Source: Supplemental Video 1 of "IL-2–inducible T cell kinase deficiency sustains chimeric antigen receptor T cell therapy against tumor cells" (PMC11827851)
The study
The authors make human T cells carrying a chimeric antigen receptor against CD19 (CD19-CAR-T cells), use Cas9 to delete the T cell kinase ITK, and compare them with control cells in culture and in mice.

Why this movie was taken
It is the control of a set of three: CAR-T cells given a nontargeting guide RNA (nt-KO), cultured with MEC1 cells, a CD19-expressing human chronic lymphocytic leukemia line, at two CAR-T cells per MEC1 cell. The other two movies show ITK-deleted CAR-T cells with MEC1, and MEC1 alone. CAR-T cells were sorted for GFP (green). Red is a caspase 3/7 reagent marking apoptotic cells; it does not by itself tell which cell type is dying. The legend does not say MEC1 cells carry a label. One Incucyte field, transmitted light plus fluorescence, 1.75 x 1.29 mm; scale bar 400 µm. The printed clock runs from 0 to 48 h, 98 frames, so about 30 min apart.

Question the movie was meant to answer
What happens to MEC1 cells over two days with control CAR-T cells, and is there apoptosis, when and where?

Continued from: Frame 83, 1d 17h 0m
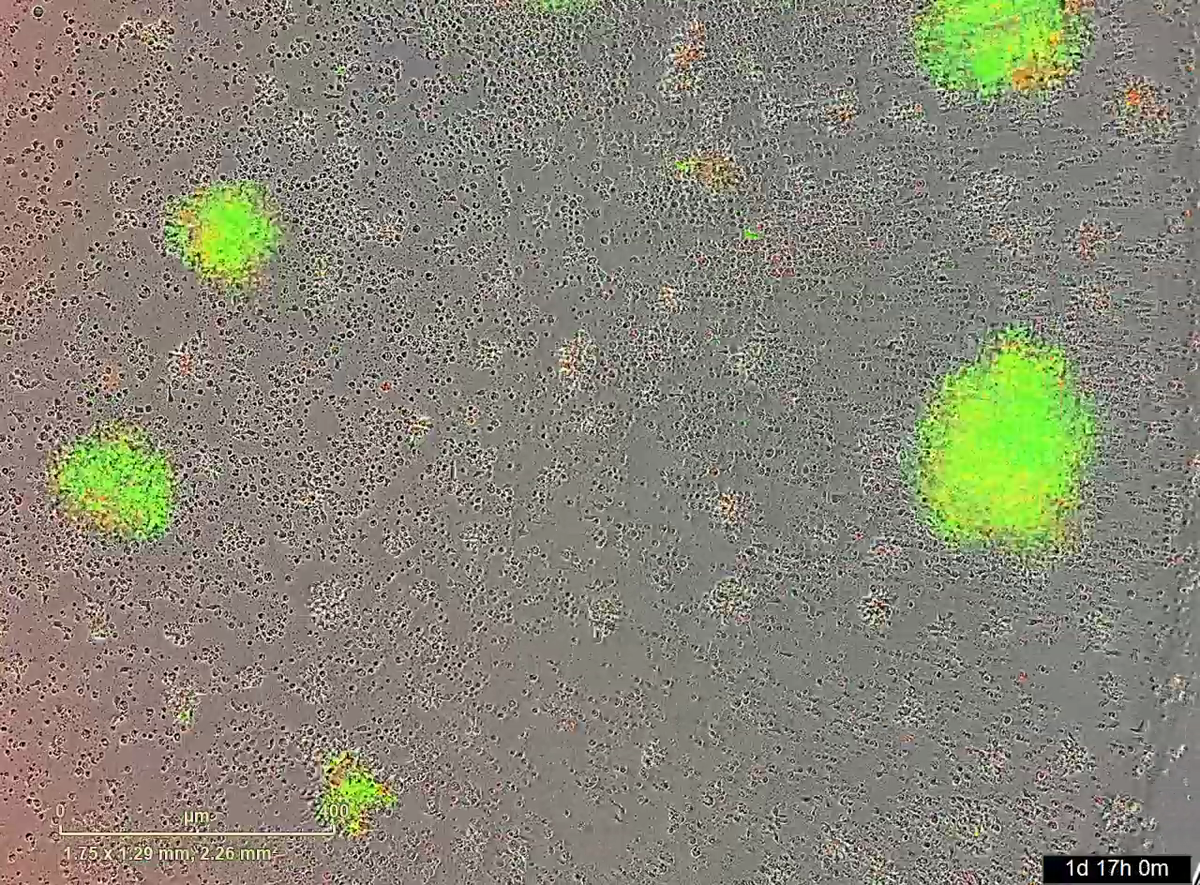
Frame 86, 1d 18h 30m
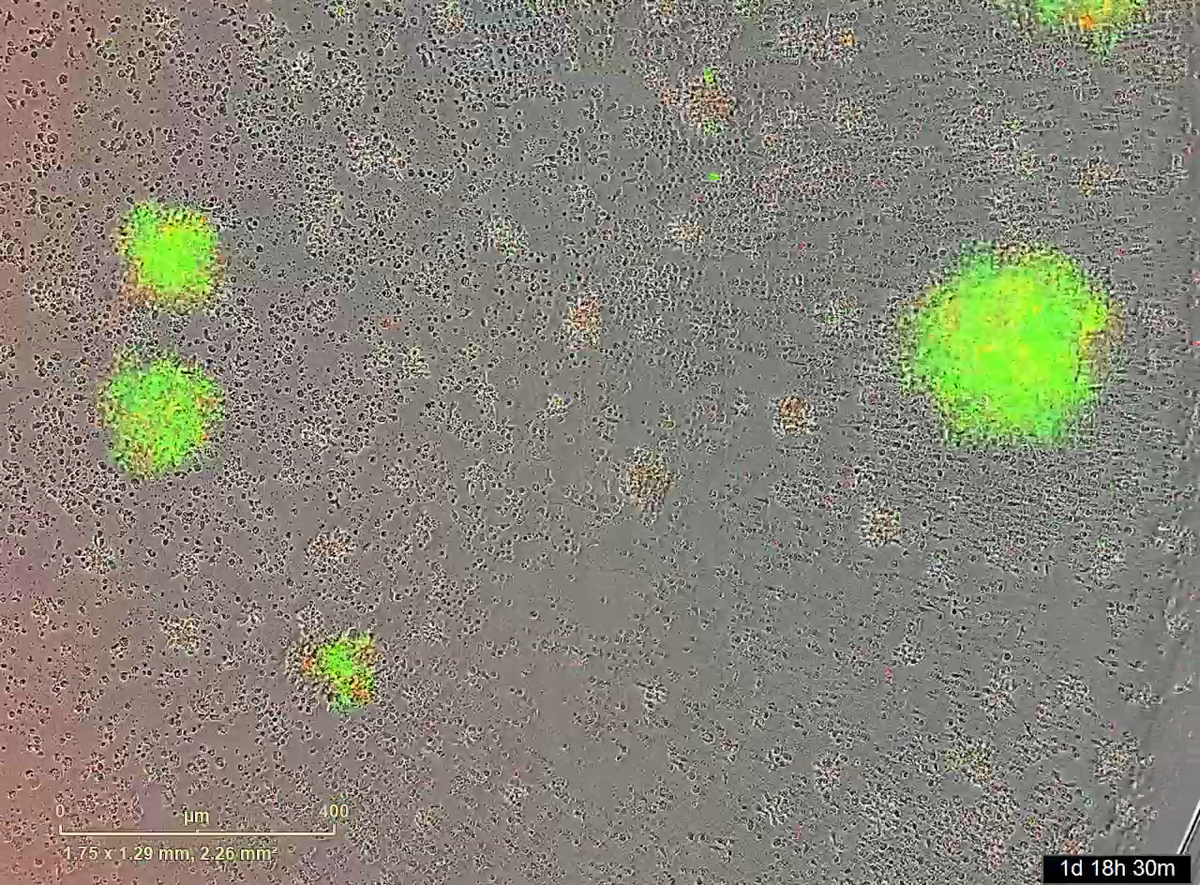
CAR-T/MEC1 aggregates keep collecting apoptotic cells from their surroundings. The GFP-poor, caspase 3/7-rich group at the upper right closes on the neighbouring large cluster and is gone by 17.5 h (day 1), when that cluster carries a new caspase-rich flank on that side. Its cells were therefore dying before contact, the clearest capture so far. The loose patch near the largest mass's former place stays dispersed, as expected if its cells adhere poorly.

Small GFP-poor groups still cohere: two near the centre approach and appear to join by 18 h, then form a compact, clearly caspase-positive clump by 18.5 h. Packing may concentrate the signal, so this need not mean a burst of killing.

The largest mass becomes notched at 17.5 h, then rounds to about 300 µm. Its final upward jump is partly field displacement, but roughly 120 µm is real and again reverses course, favouring intermittent flow. The two left clusters close from about 400 to 235 µm by 18 h without touching. Dispersed cells remain abundant but small; MEC1 clearance is not directly shown.

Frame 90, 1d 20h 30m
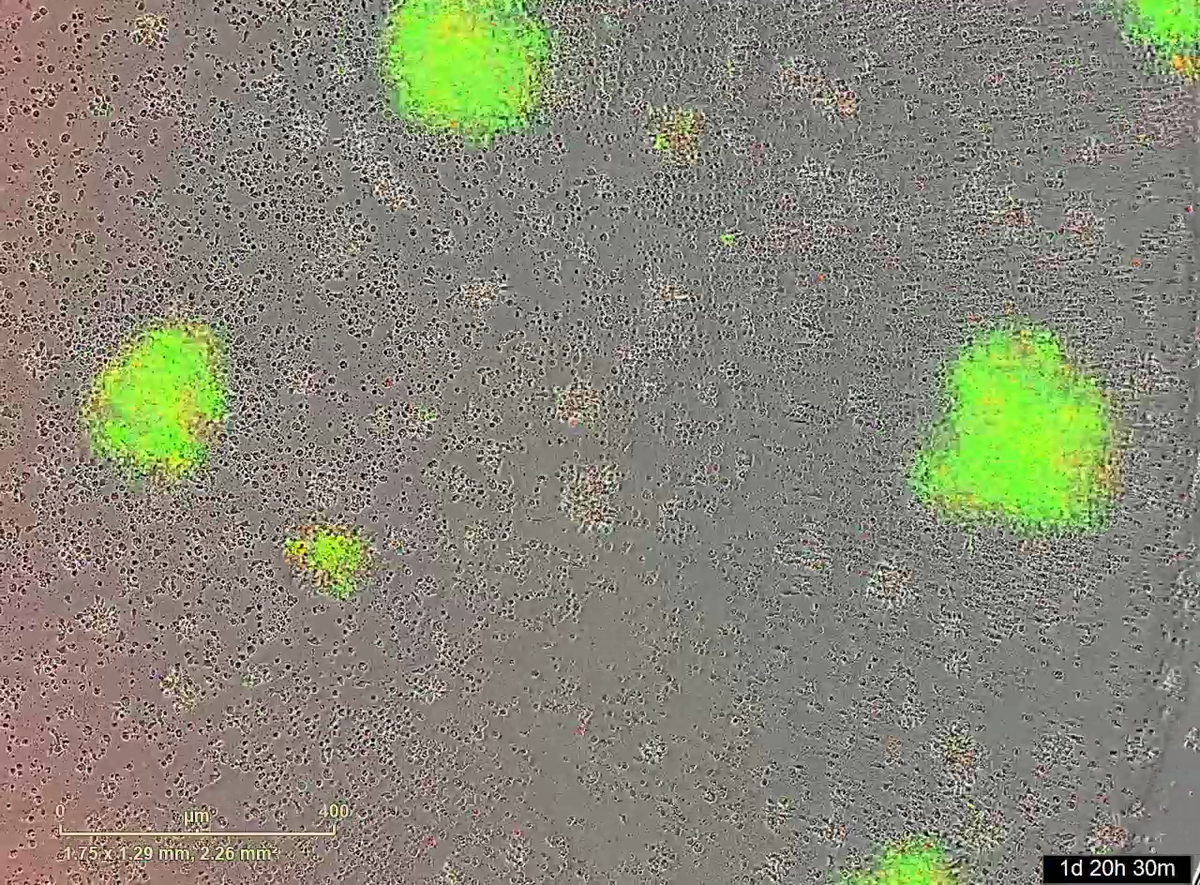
CAR-T/MEC1 clusters still fuse readily after almost two days, so CAR-T adhesion has not visibly waned. The two left clusters meet by 19 h (day 1), remain two-lobed at 19.5 h, share a smooth outline by 20 h and form an oval about 240 µm long by 20.5 h, again rounding faster than the largest mass.

That mass also gains dying cells. A GFP-poor, caspase 3/7-positive group closes on its lower left by 19 h, and a caspase-rich foot appears there by 19.5 h. The foot then looks mainly GFP-positive, perhaps because CAR-T cells cover the captured cells or these are shed. Relative to the dispersed cells the mass swings about 115 µm up and left by 19 h and about as far back by 19.5 h, becoming lobed and then wedge-shaped.

Its caspase signal keeps falling: the outer layer now has about half its signal of a day earlier, at unchanged GFP, so apoptosis within the mass appears to be subsiding. Running out of MEC1 targets would explain this; weaker killing, or dead cells losing the reagent, could too.

The central clump loosens as its caspase signal weakens, supporting packing as one reason for its earlier brightness. After 20 h the small lower-left cluster moves about 170 µm upward and the upper cluster downward into view, fitting uneven flow. Dispersed cells remain abundant but small.

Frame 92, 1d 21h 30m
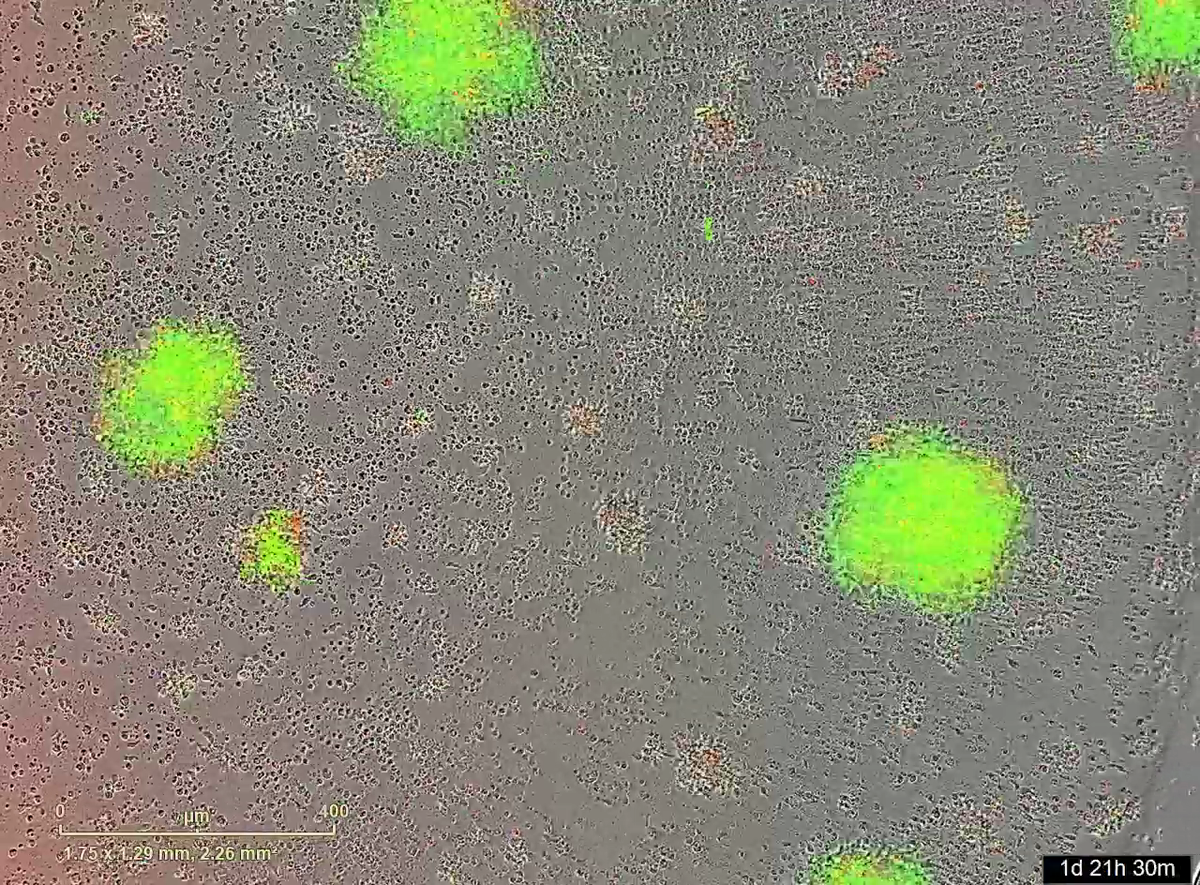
The CAR-T/MEC1 clusters stay cohesive while their cells continue to rearrange. The largest mass goes from wedge-shaped to compact, now about 300 by 275 µm, while moving down and left relative to the dispersed cells: roughly 130 µm by 21 h (day 1), then about half that. The slowing again fits a pulse of local flow, though crawling is not excluded.

A GFP-poor group with some caspase 3/7 signal, which lay in its path, is no longer separate by 21 h. GFP-poor cells then line the mass's lower-left corner, so capture is likely, although some may be hidden. The ground just vacated is sparsely populated, supporting the idea that the mass sweeps cells along.

Compaction is not universal: the upper cluster becomes lobed and ragged, its lower lobe GFP-dimmer and perhaps thinner. Caspase-rich cells change sides on the small lower-left cluster, probably through rotation. Several small groups remain caspase-positive without a general surge, and the abundant dispersed cells leave MEC1 clearance undemonstrated.

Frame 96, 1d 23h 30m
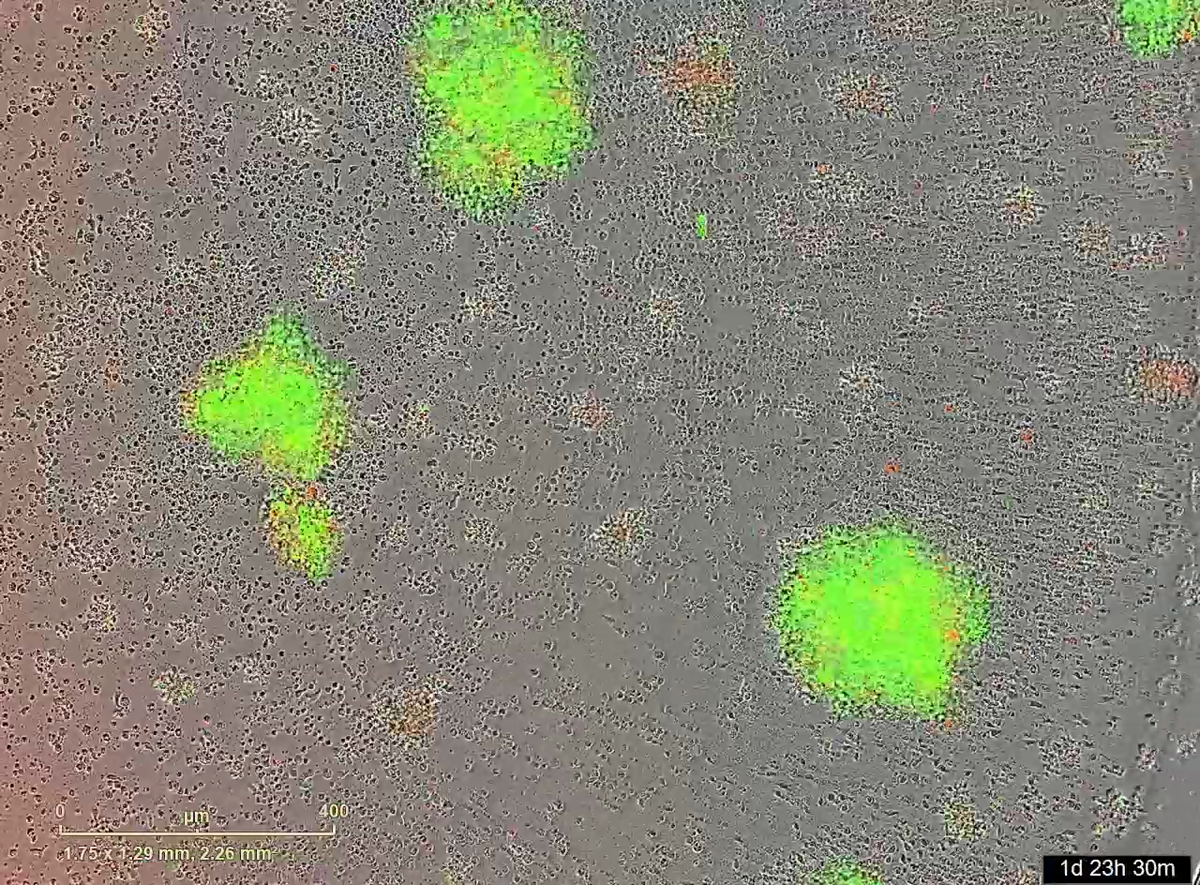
CAR-T/MEC1 clusters remain adhesive near 48 h. The left cluster moves about 150 µm rightward relative to the dispersed cells, becomes three-cornered, and by 23.5 h (day 1) its lower corner touches or nearly touches the small caspase 3/7-bearing cluster. Their outlines stay distinct, so fusion is not shown.

The largest mass moves about 100 µm right by 22 h, swings roughly 150 µm down and left by 22.5 h, pauses by 23 h, then moves about 65 µm left. Its outline turns lobed, squarish and multi-cornered, as expected if its cells still exchange contacts. A GFP-poor, caspase-positive group, probably the same one throughout, travels leftward at 5–6 µm/min after 22.5 h. Its matching pace favours local flow over CAR-T crawling, although GFP-dim T cells may be present.

Caspase signal becomes prominent in one upper group, perhaps through packing, and another caspase-rich group appears at the right edge by 23 h. Apoptosis therefore persists outside large clusters even as it dims inside them. MEC1 cultured alone also has caspase-positive foci by now, so death in these groups need not all be CAR killing. Dispersed cells remain abundant but small.

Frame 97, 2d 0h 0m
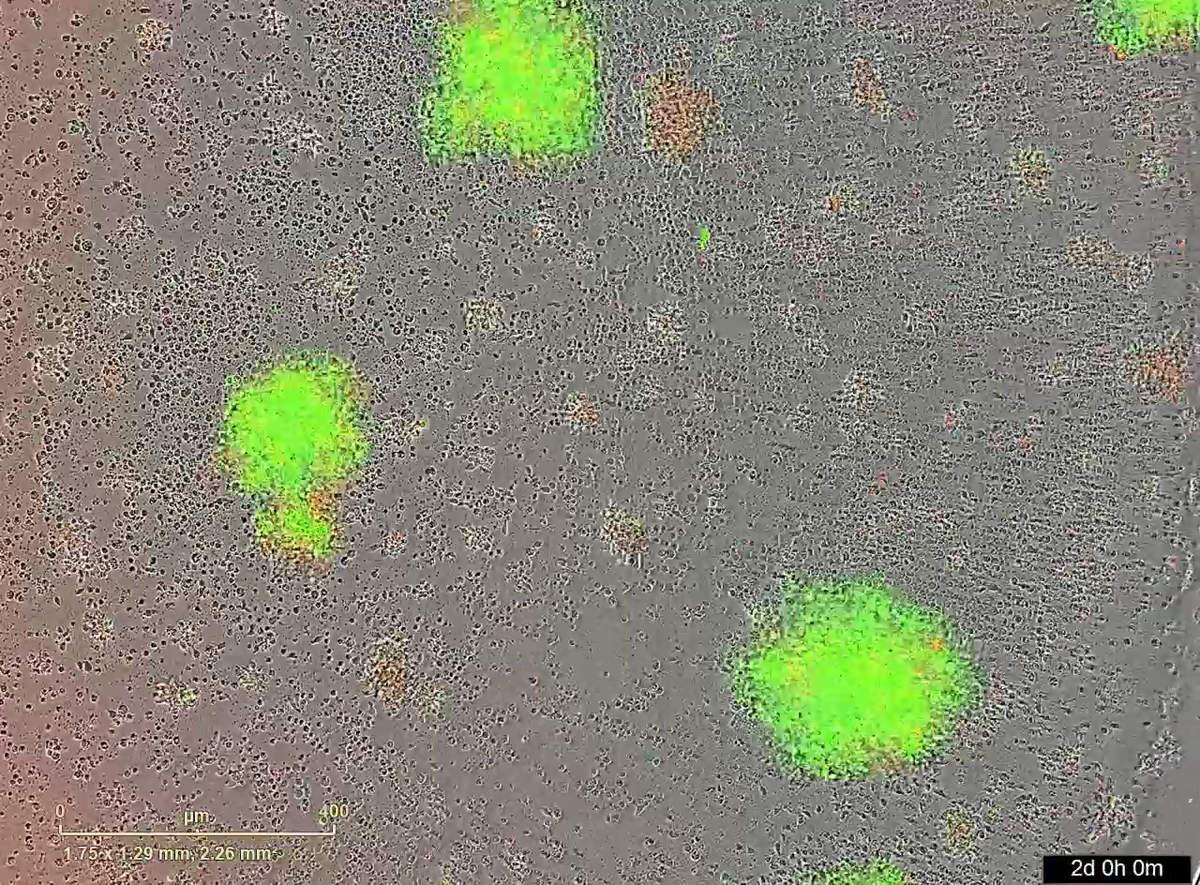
CAR-T/MEC1 clusters are still fusing at 48 h. The left cluster loses its corners, rounds up and closes on the small caspase 3/7-bearing cluster, so the contact I could not call fusion is now a broad neck. Caspase signal lies along one side of that junction, again fitting GFP-poor outer cells trapped by merging.

The upper GFP-poor group packs into a compact, more uniformly caspase-positive clump, while the one at the right edge stays looser; packing may explain part of the difference. The largest mass moves about 80 µm down and left relative to the dispersed cells as the upper cluster moves up, again fitting uneven flow. Its outer layer has only about a third of the caspase signal it had at 24–30 h, with GFP unchanged, so apoptosis there has largely subsided.

Over two days, control CAR-T cells formed lasting clusters in which caspase signal appeared at 3–4 h, peaked at about 18–30 h and then declined. MEC1-sized cells left the dispersed layer within 6–12 h and did not return, and the remaining free cells are small. MEC1 cultured alone instead keeps its larger cells and builds GFP-free clusters hundreds of µm across by 48 h, with scattered caspase foci; none forms here. Together this favours CAR-T killing of MEC1, although MEC1 carries no label and complete clearance is not shown.

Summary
CAR-T cells carrying a CD19 receptor should recognise MEC1 cells, become activated, adhere and release granzymes, which can activate caspases 3 and 7. At 0 h both populations are dispersed, with only scattered caspase signal. Loose aggregates appear by 1–2 h, too fast for division and hours before MEC1 cultured alone clusters. By 6 h GFP is concentrated in them, placing CAR-T cells inside, and the larger, MEC1-sized cells have mostly left the dispersed layer: bodies of at least 9 µm fall from over half of countable single cells to about a fifth at 6 h and a tenth by 12 h. Caspase signal becomes noticeable in clusters at 3–4 h, fills them by 12–18 h and stays high until about 30 h.

The clusters coarsen by fusion, producing a mass about 400 µm long at 26 h that becomes compact by 33 h. Later they repeatedly change shape and take in dying cells, while caspase signal inside them declines to 48 h. Their fast, reversing movements fit local flow better than crawling, which remains possible. Fusion continues at 48 h, so adhesion persists. The abundant free cells at the end are small: probably small T cells, shrunken dying cells or both. CAR engagement, killing and victim identity are inferred, not seen.

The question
The movie answers partly. It clearly shows apoptosis: scattered at 0 h, noticeable in clusters from 3–4 h, strong through whole clusters at 18–30 h and then waning, with GFP-poor groups still positive at 48 h. The 18 h and 26 h frames best show the clusters; the 48 h frame shows the groups.

MEC1 has no stated label, so its fate is inferred. The MEC1-alone movie makes the inference stronger: there, large free cells persist, GFP-free clusters grow to hundreds of µm, and caspase signal stays scattered until late. With control CAR-T cells, the large free cells go within 6–12 h, no large GFP-free cluster forms, and cluster caspase rises early. The likeliest reading is that MEC1 cells are pulled into CAR-T clusters, killed there and prevented from expanding. Dying T cells may contribute and complete clearance is not shown. The ITK-deleted movie shows broadly the same sequence of clustering, loss of large free cells and cluster caspase; one field each cannot rank killing.

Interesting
First, caspase signal in the largest mass wanes after 30 h: by 48 h its outer layer keeps about a third, while GFP there is unchanged, so masking by GFP is not the cause. Targets may be used up, killing may slow, or dead cells may lose the reagent. I am confident of the fall, not its cause; adding fresh labelled MEC1, or dissociating clusters for flow cytometry, would separate these.

Second, clusters collect cells already dying elsewhere (15.5 h and, most clearly, 17.5 h, day 1), so cluster signal may include deaths that began outside. Release of such cells (16.5–17 h) is doubtful: the patch left behind is faint and lies where a group sat before contact. Confocal tracking of labelled MEC1 with the caspase reagent would test both.

Third, clusters merge like viscous drops, small ones rounding faster, yet the largest mass repeatedly loses its roundness. MEC1 clusters without T cells also travel, fuse and change shape, so such movement does not need CAR-T cells. Adhesion with ongoing rearrangement, pushed by flow, could explain this; LFA-1 blockade, actomyosin inhibition and viscous medium would test adhesion, contraction and flow.

